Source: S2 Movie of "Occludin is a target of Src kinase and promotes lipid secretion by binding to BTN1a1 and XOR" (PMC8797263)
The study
The authors use Ocln mutant mice and cultured mammary cells to ask whether Occludin (OCLN), first known as a tight junction protein, has a role in the lipid droplets of milk-producing cells.

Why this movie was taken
It is one of three live recordings in which tagged OCLN is filmed together with another protein, here BTN1a1, a protein already known to be needed for lipid droplet secretion. Living mouse mammary epithelial cells express both fusion proteins. The movie caption and Methods give mCherry-OCLN (red) and EGFP-BTN1a1 (green); a figure legend gives the opposite tags, so the colour assignment is not fully certain. Yellow is where red and green overlap in the image. The Methods name HC11 cells, kept 4 days in differentiation medium with prolactin; the Results say primary mammary cells. Single panel, confocal (Zeiss LSM980), 63 frames. Frame interval not stated and no clock printed. Scale bar 2 µm. Lipid droplets are not separately labelled.

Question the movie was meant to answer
Where are the OCLN and BTN1a1 signals relative to each other in living cells, and how does each behave over time?

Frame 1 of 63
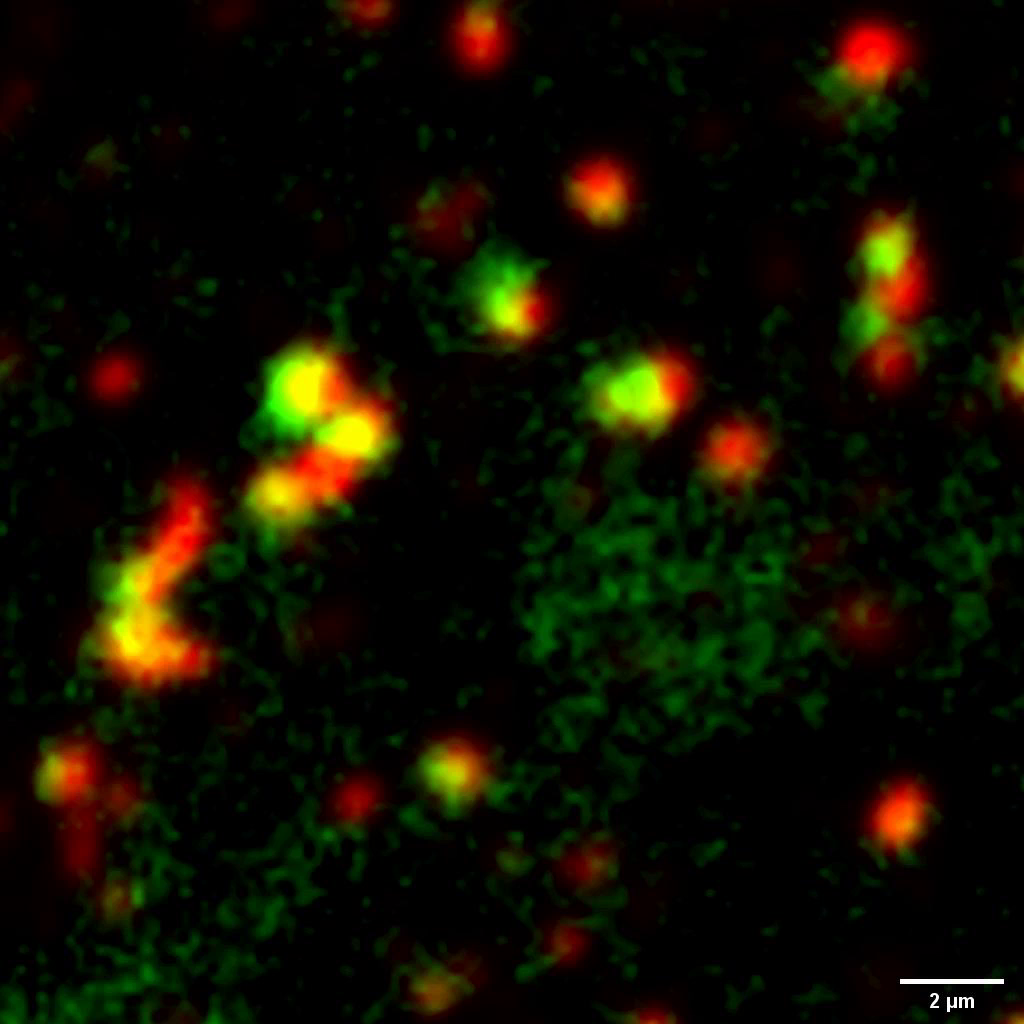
These mammary epithelial cells, driven toward milk production by prolactin, make tagged OCLN and BTN1a1. In lactating cells, triglyceride made at the ER fills lipid droplets that grow, move to the apical surface and leave wrapped in plasma membrane; stable droplet contact with that membrane needs BTN1a1 (PMC9500548). Both proteins span membranes, OCLN four times and BTN1a1 once, so they normally travel in bilayers such as ER and vesicles, whereas a droplet has only a phospholipid monolayer. The movie tests whether OCLN shares structures with BTN1a1 and whether the two move together.

At the start, both proteins are already concentrated in compact bodies, mostly 1 µm or so across, some joined into chains and bent clusters about 3-4 µm long. The overlap is partial: many bodies carry OCLN and BTN1a1 in adjoining domains, while others hold almost only OCLN (by the caption's tag assignment). BTN1a1 also forms a faint mesh, possibly ER or background. The side-by-side pattern suggests touching compartments or subdomains, although a delay or offset between channels could exaggerate it. In other work on HC11 cells, OCLN vesicles of about this size overlap RAB5, RAB7 and RAB11 endosomes to varying degrees (PMC11321699), so endosomes are a strong candidate here; with droplets unlabelled, droplet-associated membranes remain possible. Acidic lysosomes quench EGFP more than red tags (PMC4207750), which could produce OCLN-only spots.

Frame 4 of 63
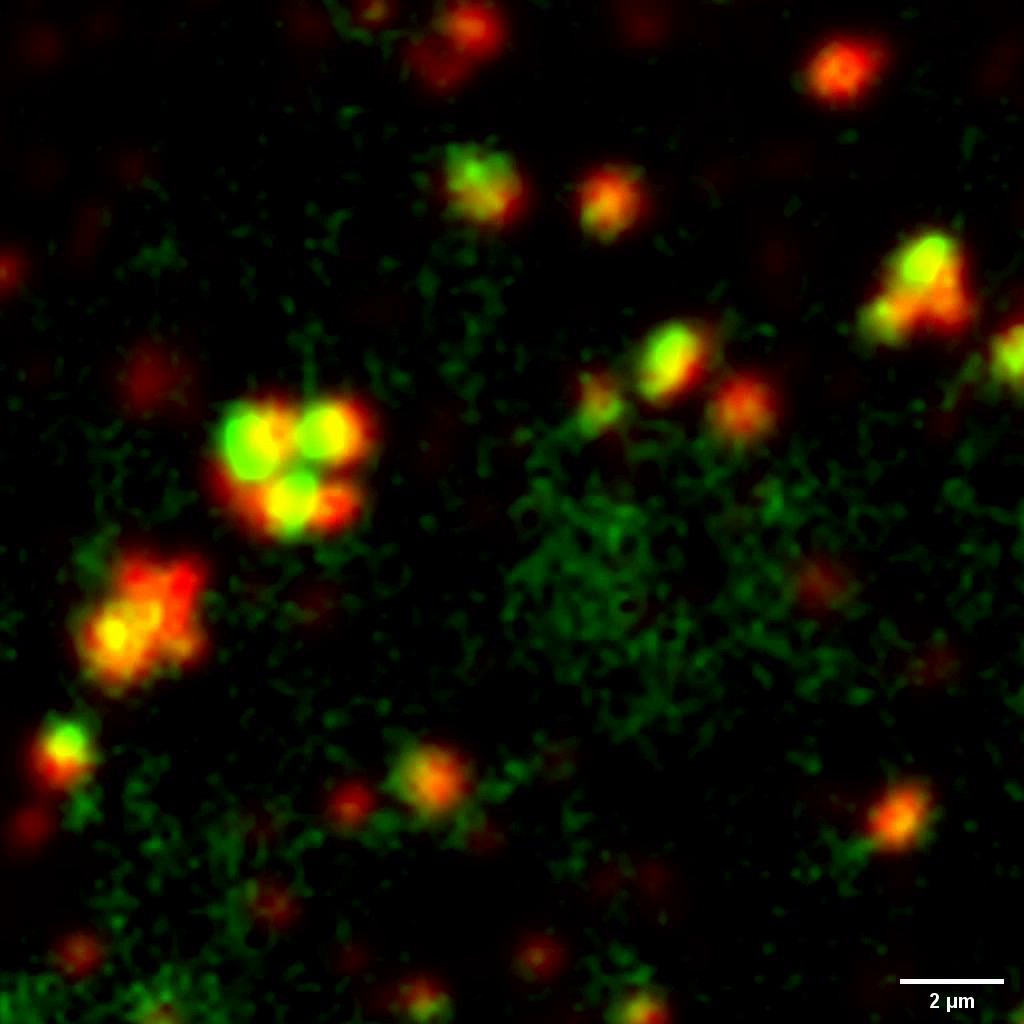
The OCLN- and BTN1a1-bearing bodies are mobile and stay associated while they rearrange, which suggests that members of a cluster are tethered or held together by shared surroundings. By the next frame, the brightest bent chain has folded into a compact ring of bodies, which then shuffle without scattering. The longer chain below it and the smaller one across the field also bunch up. Individual bodies remain distinguishable in the ring, so this looks like clustering rather than fusion. A mixed body above the ring jumps about 1.8 µm in a single frame carrying both signals, then slows, while an OCLN-rich one elsewhere hardly moves. Motor transport, cytoplasmic jostling and tumbling through the focal plane could each contribute.

The BTN1a1 side faces different ways on different bodies, and on one near the lower chain it swings around, so a fixed channel offset cannot explain it all; a small constant shift of about 0.1 µm does add to it. A delay between channels remains possible, because the nearly stationary body shows closely overlapping signals. Joint movement supports physical association, but does not identify the bodies as lipid droplets.

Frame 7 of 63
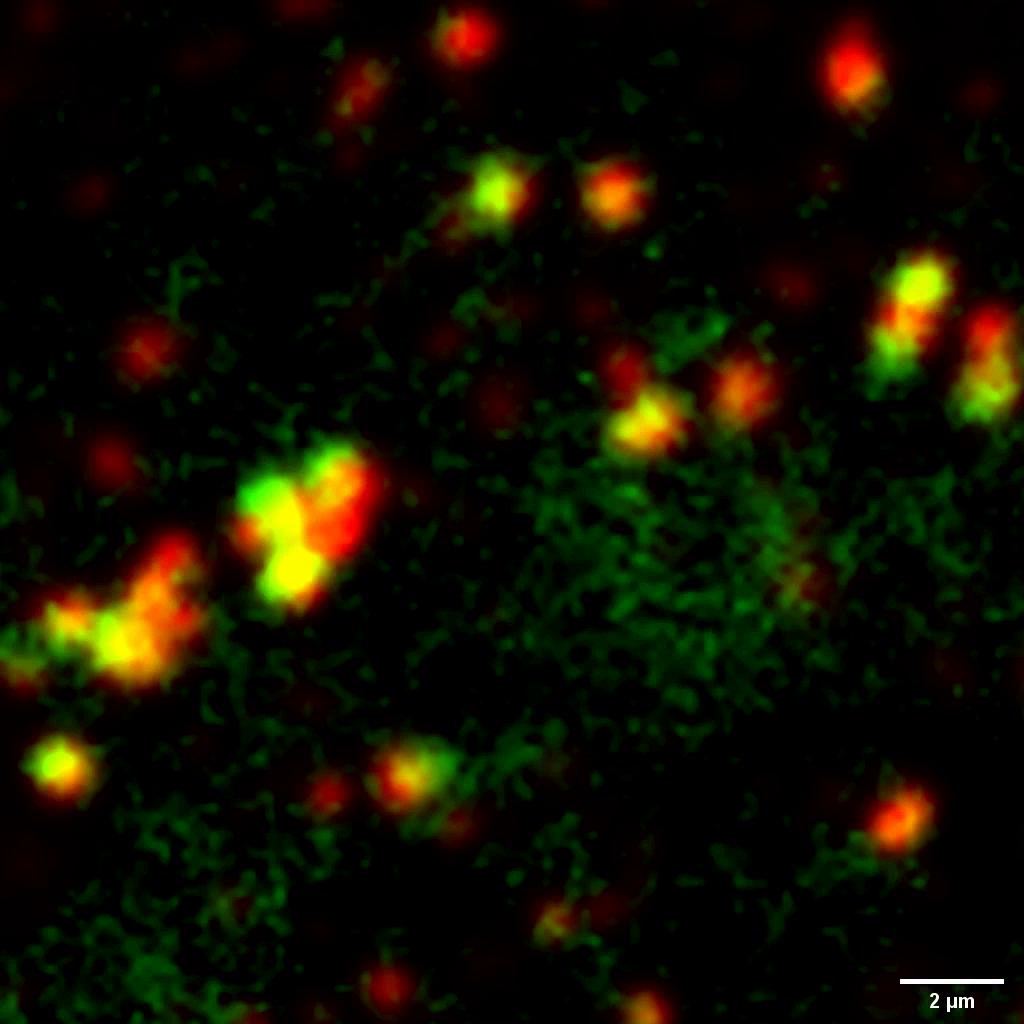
The OCLN- and BTN1a1-bearing bodies keep rearranging as loosely held groups, still without clear fusion. The ring holds its shape at first, then collapses into a tighter packet whose members can still be told apart, and shifts about 1 µm toward the neighbouring cluster. That cluster gains a mixed body on its outer side, either captured there or risen into focus. Tethers, shared cytoskeletal tracks or crowding could keep the members together.

The side-by-side domains now look less secure as true subdomains. In the pair near the mesh, BTN1a1 and OCLN separate during displacement and then largely overlap. On another body, BTN1a1 switches from one flank to the other, while two nearly stationary bodies keep both signals closely overlapped. Tumbling could do this, but a delay between channels explains it more simply. Differences in the OCLN:BTN1a1 ratio between bodies are better evidence of distinct composition than the offsets.

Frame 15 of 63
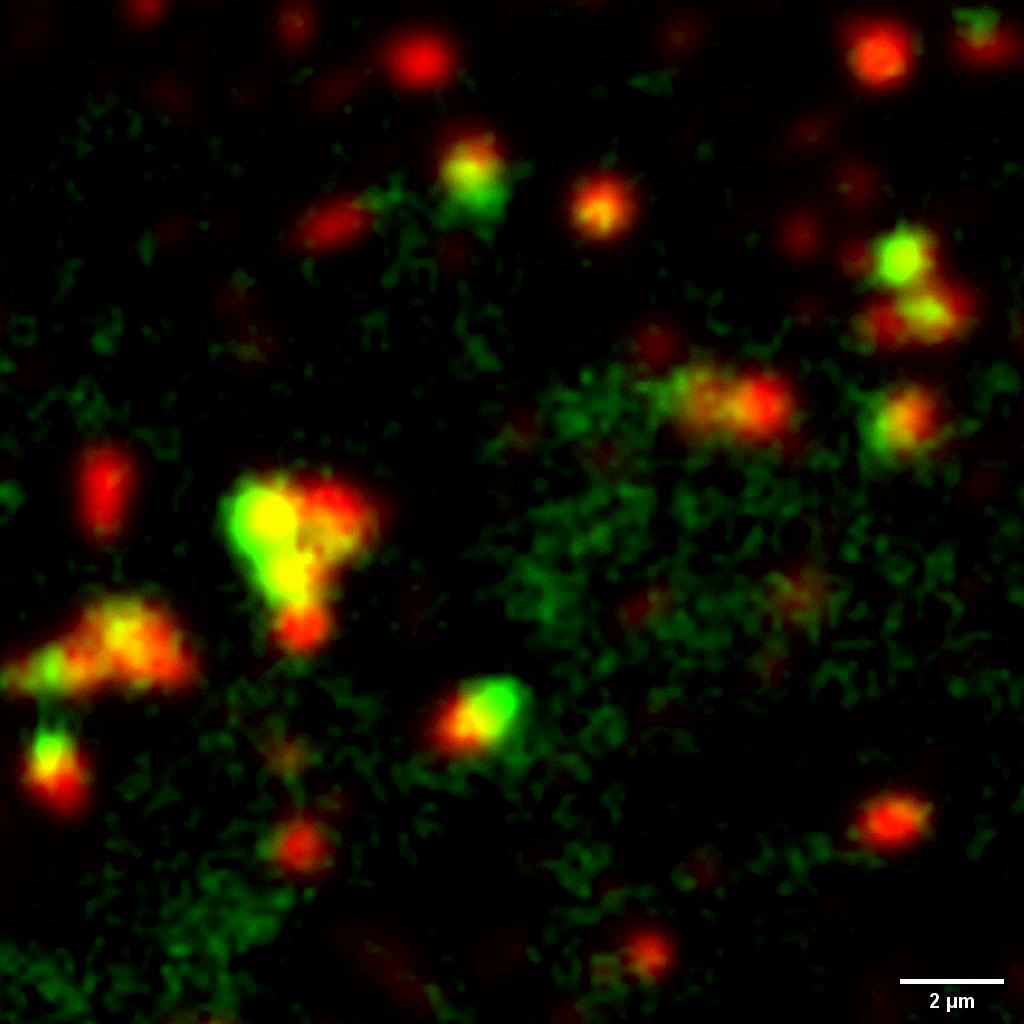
The OCLN- and BTN1a1-bearing bodies now exchange neighbours, so whatever holds a cluster together is flexible and reversible. The large packet unfolds into a chain and then refolds, with an OCLN-rich member hanging on at one end and the bodies still distinguishable. An OCLN-rich body loosens from the adjoining cluster and ends up about 1-2 µm away. Near the opposite edge, two pairs link into a continuous chain, then part in a different grouping. Weak tethers, shared tracks or crowding would all allow this, and some changes may be bodies crossing the focal plane.

Composition outlasts these contacts: a BTN1a1-rich body and OCLN-rich ones keep their bias while touching mixed neighbours, so touching has not visibly mixed their membranes. In a solitary body both signals coincide while it lingers, then BTN1a1 leads as it jumps about 1 µm, strengthening the channel-delay explanation for such offsets, though subdomains are not excluded.

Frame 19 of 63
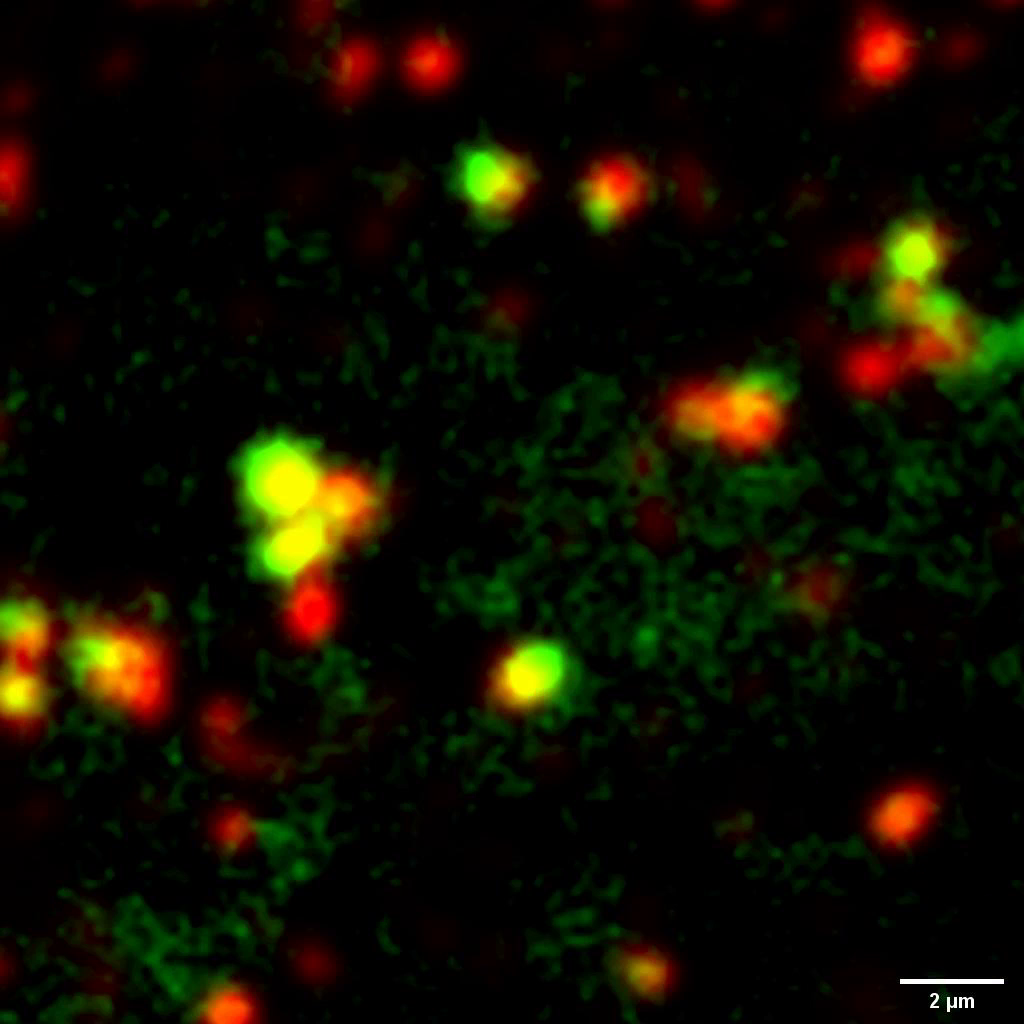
The main packet now keeps the same arrangement in every frame: two BTN1a1-rich bodies, a mixed neighbour and an OCLN-rich tail. Some contacts are therefore steadier than the earlier reshuffling suggested, yet the tail gains no visible BTN1a1, so contact still brings neither fusion nor detectable mixing.

Elsewhere, partners change. The neighbouring cluster sheds its outer end, which pairs with the mixed body below it, while another mixed body joins the BTN1a1-rich chain across the field. An OCLN-rich body apparently passes a mixed one and approaches another OCLN-rich body, perhaps carried by motors. A faint OCLN arc could be a tubule or a vesicle blurred by movement.

In the solitary mixed body, BTN1a1 switches flanks and tends to point where the body goes next, as a channel delay predicts. The packet's uppermost body instead keeps its BTN1a1 margin facing outward with little displacement. That side matches the small constant channel shift, about 0.1 µm, so this margin is weak evidence for a subdomain; glare from a bright signal could add to it.

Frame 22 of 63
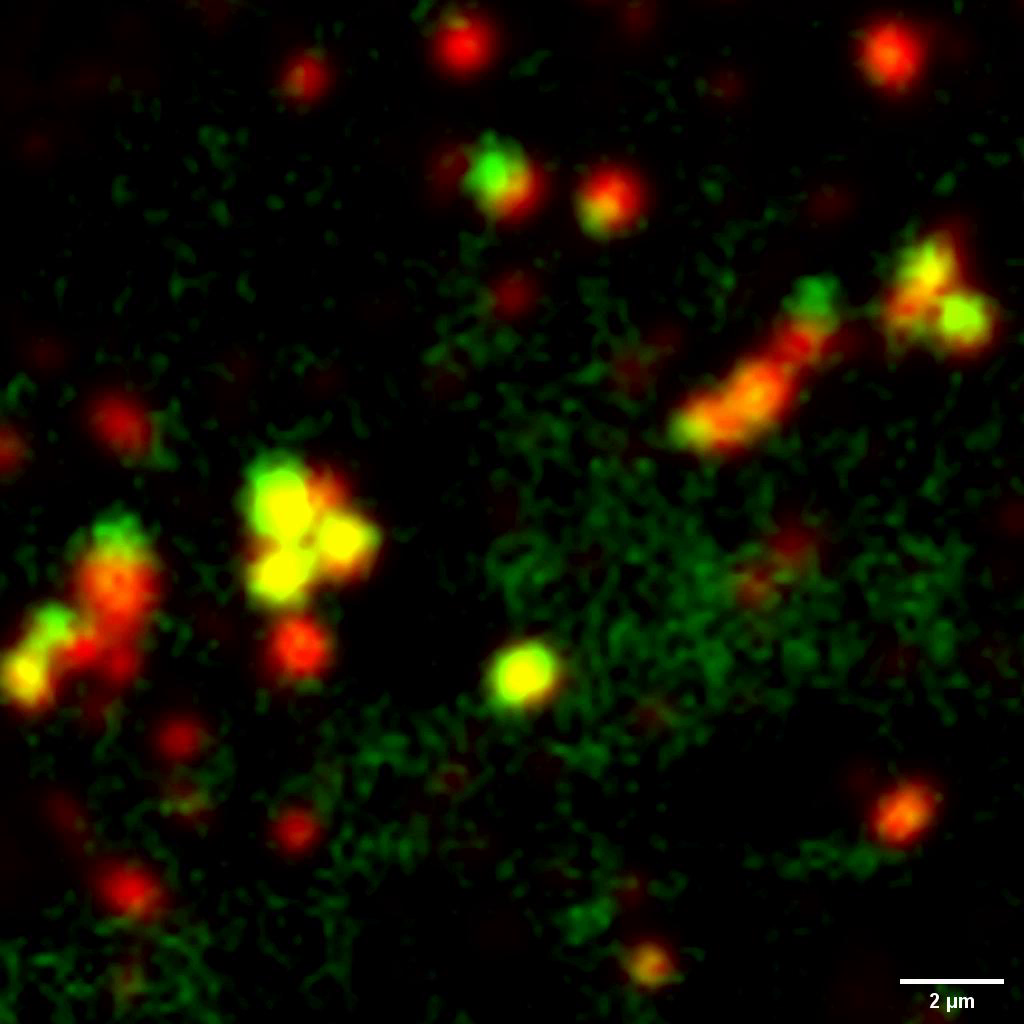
The OCLN- and BTN1a1-bearing bodies keep forming and losing contacts, while members of the main packet stay together. The neighbouring cluster relinks through OCLN-rich bodies to the pair it had left, then swings upright, so that separation was reversible. Across the field, the mixed pair lengthens into a chain with an OCLN-rich end. That end may have come from the BTN1a1-rich group, but its path is too fast to follow with certainty.

The packet's mixed neighbour now shows much more BTN1a1 overlap beside an OCLN-rich patch. Another body rolling into focus would explain this, although membrane exchange is no longer excluded; the OCLN-rich tail still gains no clear BTN1a1.

The uppermost body's BTN1a1 margin swings outward and then realigns, and the solitary body's signals coincide while it lingers. Both weaken the case for fixed subdomains and favour a channel delay. The earlier OCLN arc gives way to a compact body, making motion blur likelier than a tubule.

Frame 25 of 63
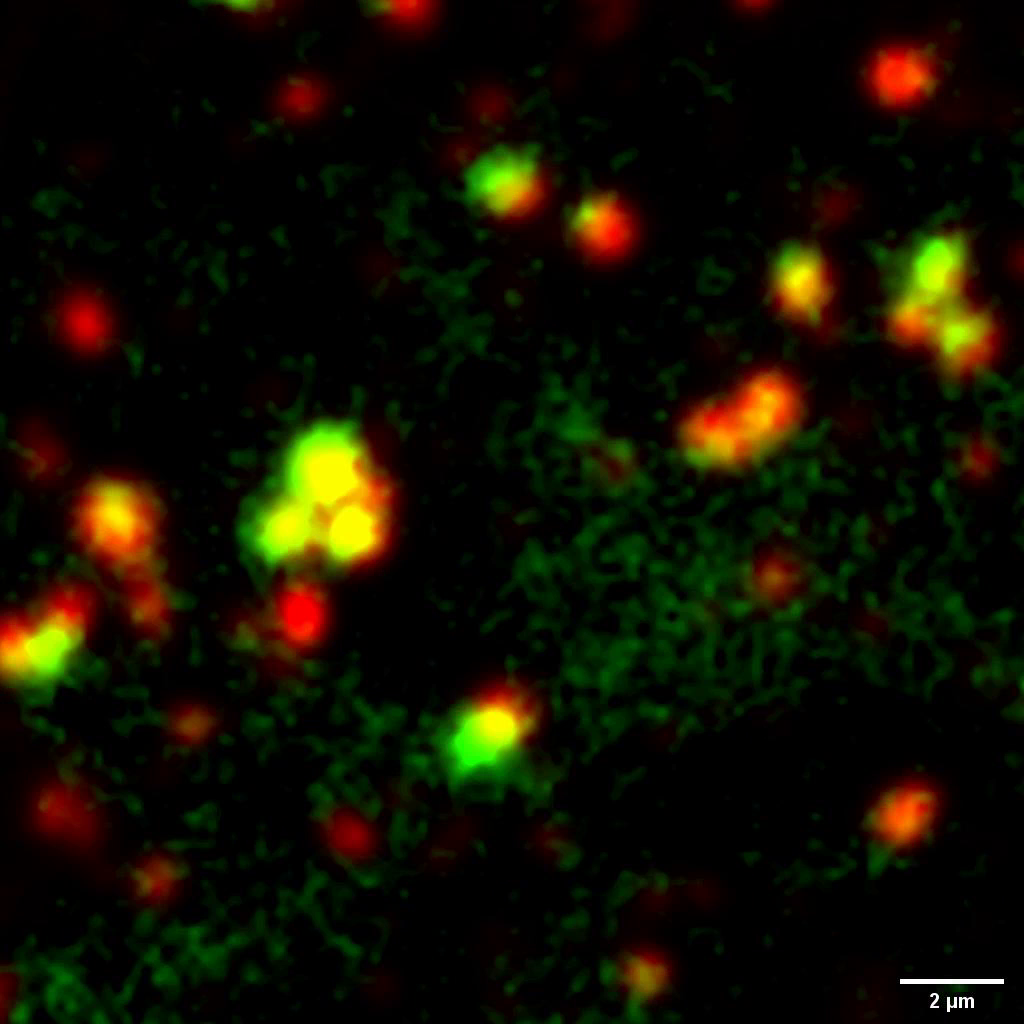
The main packet turns as a unit: its three BTN1a1-rich bodies tighten into a triangle while the OCLN-rich tail follows across a narrow gap, so a tether or shared track may hold it rather than close contact. An OCLN-rich patch persists on the triangle's flank, favouring a separate body in the crowd over membrane exchange.

Other contacts are brief. Across the field, the chain's far end detaches and hovers about 1 µm from the remaining pair, its two signals increasingly overlapping. I called that end OCLN-rich, but it was probably a mixed body caught in motion. On the opposite side, an OCLN-rich body brushes the neighbouring cluster and then appears to leave.

The solitary body's signals stay nearly coincident while it lingers, then split by about 0.5 µm as it jumps, BTN1a1 leading. That repeat strengthens the channel-delay explanation and suggests both proteins share this moving structure.

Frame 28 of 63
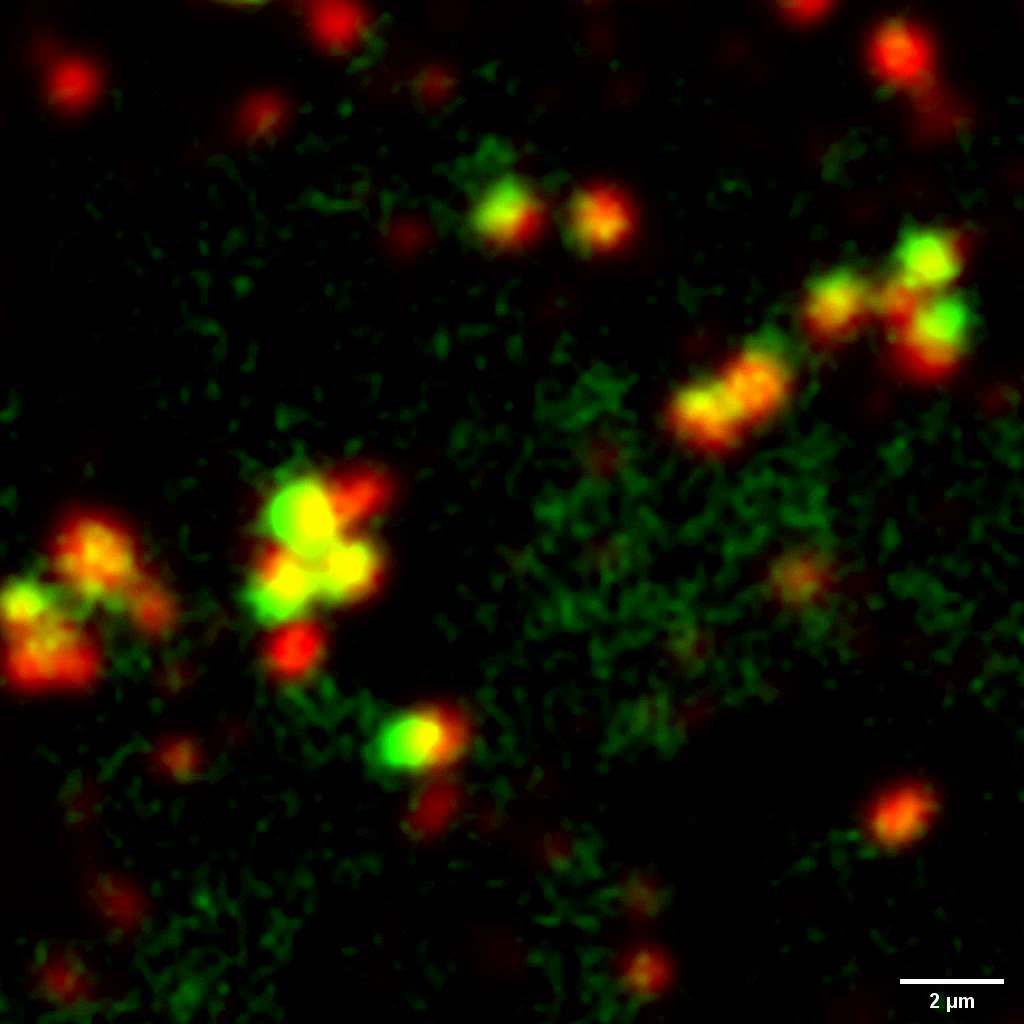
The main packet releases one of its members part way, settling a question from before: the OCLN-rich patch on its flank swings outward as a distinct lobe beside the uppermost body. It was therefore most likely a separate OCLN-rich body all along, which makes membrane exchange less likely. The three BTN1a1-rich bodies stay together while the tail closes its gap and touches them, still without visible BTN1a1. A tether or a shared track would allow this loosening and re-docking.

Across the field, the mixed body that left the pair drifts about 0.8 µm and now touches the OCLN-rich side of the BTN1a1-rich group, so bodies switch partners without losing their composition.

In the solitary body, BTN1a1 points first along the next displacement, then upward before an upward shift, while a nearly stationary body elsewhere keeps both signals overlapped. Both fit a channel delay. A dim OCLN-rich body comes close to it, but whether they bind is unclear.

